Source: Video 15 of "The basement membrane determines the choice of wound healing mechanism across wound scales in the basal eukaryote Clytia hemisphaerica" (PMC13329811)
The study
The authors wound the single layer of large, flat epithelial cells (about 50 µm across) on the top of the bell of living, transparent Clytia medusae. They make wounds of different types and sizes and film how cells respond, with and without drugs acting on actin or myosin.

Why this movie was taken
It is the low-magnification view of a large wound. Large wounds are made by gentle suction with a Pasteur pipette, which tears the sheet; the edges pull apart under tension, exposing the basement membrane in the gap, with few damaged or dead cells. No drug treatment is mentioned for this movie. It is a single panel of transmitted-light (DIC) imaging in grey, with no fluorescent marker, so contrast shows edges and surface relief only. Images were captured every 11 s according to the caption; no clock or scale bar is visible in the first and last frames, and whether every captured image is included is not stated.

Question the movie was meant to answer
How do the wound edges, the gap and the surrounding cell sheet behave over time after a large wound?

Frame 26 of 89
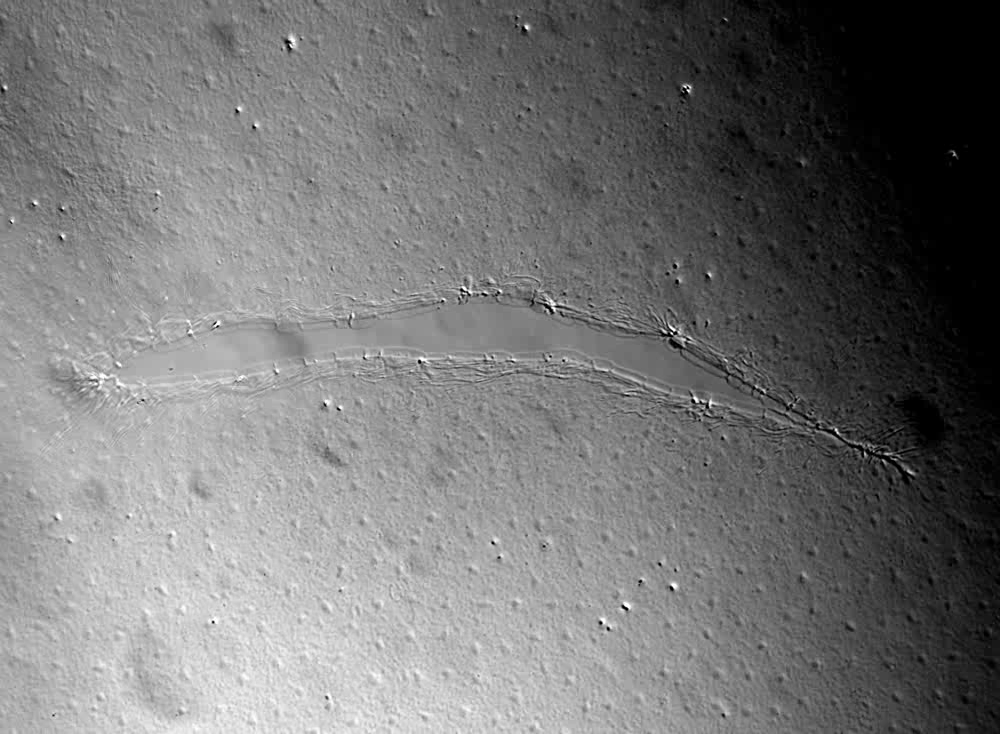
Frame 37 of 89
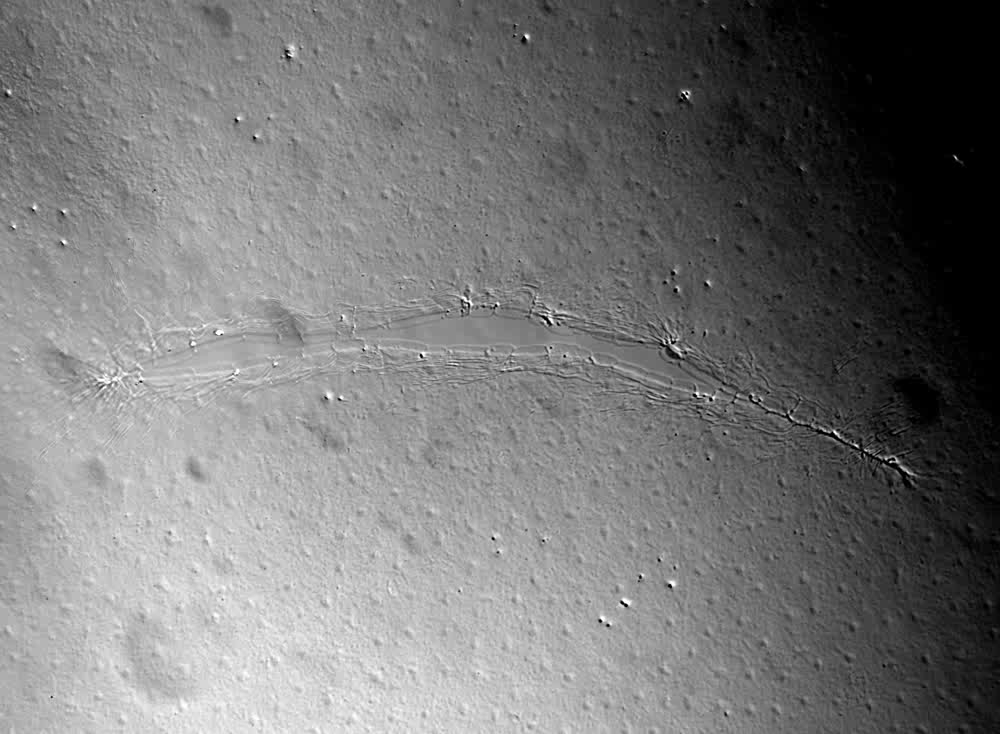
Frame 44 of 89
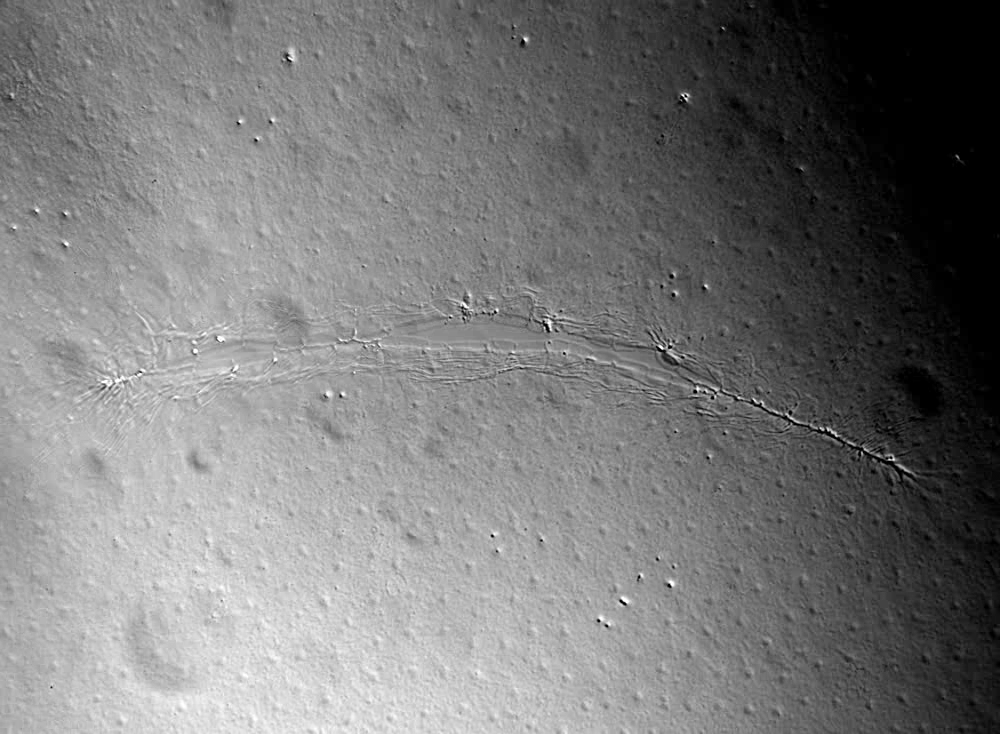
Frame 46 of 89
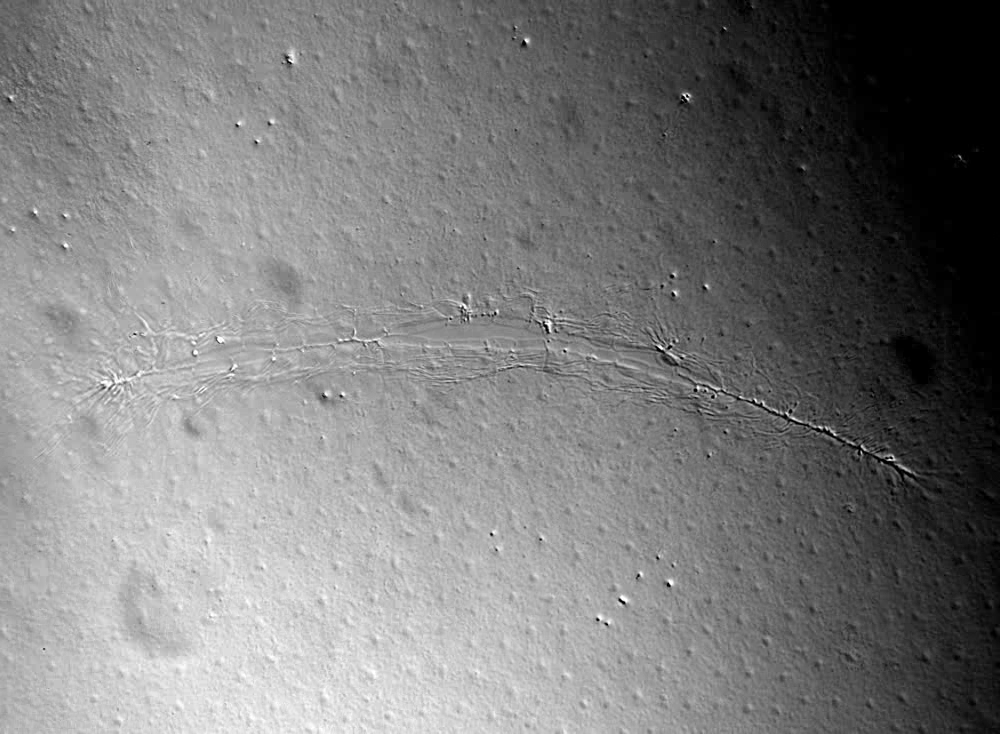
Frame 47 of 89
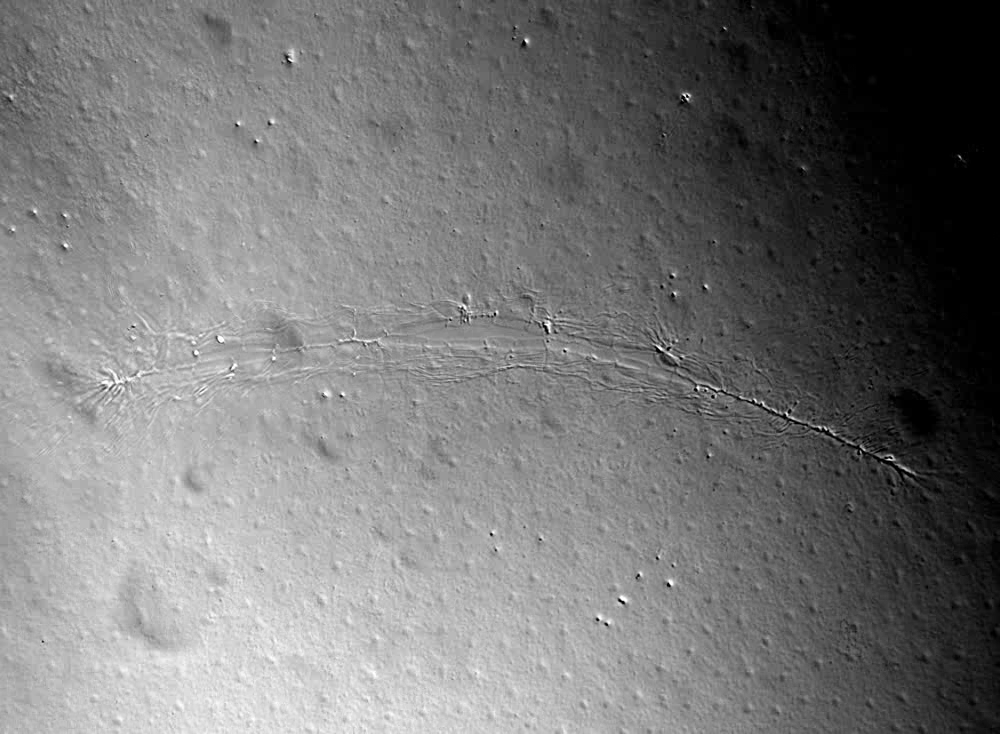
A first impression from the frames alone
Short transverse pleats appear and fade piece by piece along the seam after fronts meet, suggesting local contraction triggered by contact. Seen: pleats cross the tapered seam first, then its middle, then the part beside the large knot, and fade in turn. A separate set on the blunt half sharpens at about frames 56-66 and is mostly gone by about 76. Pleats therefore follow local seam formation, with two starting places, so this is not one sweep from one end. Established: zippering followed by myosin-dependent contraction and relaxation is described in Clytia. Inference: each stretch contracts transiently in response to contact. Relief of compressed surface without active contraction, or focus change, could produce part of it.

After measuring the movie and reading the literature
Healed jellyfish wound seam tightens piece by piece
As the two edges of one large jellyfish skin wound meet, several stretches of the new seam pucker and shorten and then relax one after another, which the same laboratory described in 2017 as a wave of zippering, contraction and relaxation.

When a torn jellyfish epithelium closes along a line, parts of the new seam pucker, shorten and relax one after another. This is one wound in one movie, and neither its cause nor its trigger was tested: there is no drug and no myosin label here. A control meant to show that shortening is confined to the seam was too noisy to decide. It even showed dips beside two taper stretches, so I make no claim about how far the shortening spreads into the sheet.

The pleats the first reader saw are there: on the taper from about frame 19, and on the blunt half most clearly at frames 56-72. Their fading is partly optical, since far-field texture drops about 40%. After correction the blunt set peaks at frame 64 and is still well above its starting level at frame 76, so it fades later than stated.

Seam length is the better witness. Of eight tracked intervals, five shorten and recover. The outer taper is shortest at frames 45-46 (0.82-0.86 of final length), the next stretch at 52-53, the next at 54 or 62 depending on where tracking starts, and the one beside the knot at 75. The blunt stretch is shortest at 65 (0.81-0.83). The order from tip to knot holds in five of five tracking starts. Refocusing cannot move landmarks together and apart.

Several results cut the other way. Two intervals shorten without recovering and one stays flat. A second tracking method puts the blunt minimum nearer frame 72. The frame-75 minimum sits between image jumps. Some early tracking found minima before closure.

The likeliest reading is contraction by the known actomyosin cable after fronts meet, followed by relaxation. Contact and loss of exposed basement membrane coincide here, and the authors favour the latter as the signal. Among opened movies, the one other wound that closes along a seam, S9, shows similar pleats by eye. S14, S10 and S6 are no fair test.

The finding is ordinary for this animal. The source paper cites this movie for contraction after lamellipodia meet, shows a still in Fig. 6D and draws a hatched then smooth seam in Fig. 7A, without local timing. The 2017 paper from the same laboratory, which I opened, reports the wave of zippering, contraction and relaxation along long wounds, first-contracted areas relaxing first, and loss of contraction in blebbistatin. What remains is a rough lag of 18-28 frames, using contact times judged by eye, and two separate starts in a single wound.

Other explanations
1. Passive buckling or elastic recoil of surplus edge material (about 15%). For: pleats report compression only, two intervals shorten without recovering, and neighbouring tissue may shorten too. Against: shortening then reversal after closure; blebbistatin abolishes post-zip contraction in the 2017 paper, though not tested in this wound.

2. Focus or contrast change (below 5% as whole explanation; certainly part of the fading). For: far-field texture falls about 40%. Against: normalised blunt texture still rises and falls, and landmarks move.

3. Animal movement or image registration (below 5% overall, higher for the interval beside the knot). For: jumps at frames 64-65, 71-72 and 77-78; frames were aligned by SIFT. Against: a uniform image rescale would give all intervals the same timing, but minima differ by up to 30 frames.

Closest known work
PMC5735930 (Kamran et al. 2017), opened: the nearest result. Same: portions of lamellipodia meet and zip, fronts meet asynchronously, seams contract parallel to the wound almost immediately, puckers mark contraction, areas that contracted first also relaxed first, zippering-contraction-relaxation moves as a wave down longer linear wounds, and contraction is lost in blebbistatin. Different: abrasion wounds; no length curves or two separate starts in the passages read. Left as new: rough numbers for one wound.

PMC13329811 (source), opened: contraction after lamellipodia meet, citing this movie; no local timing.

PMC7008250 (zippering in mouse neural tube), search summary only, not opened: junction shortening at a zip point, different tissue.

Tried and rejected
Relief-texture kymograph: dominated by beads, knot and debris. Raw fading as relaxation: rejected, the whole image softens. Dense flow on the blunt half before about frame 46: points drift off the seam. Off-seam control for locality: too noisy to decide, with dips beside two taper intervals, so my earlier claim that shortening is local to the seam line is withdrawn. A texture measure below the seam, tried as an automatic contact clock, gave no clear contact time.

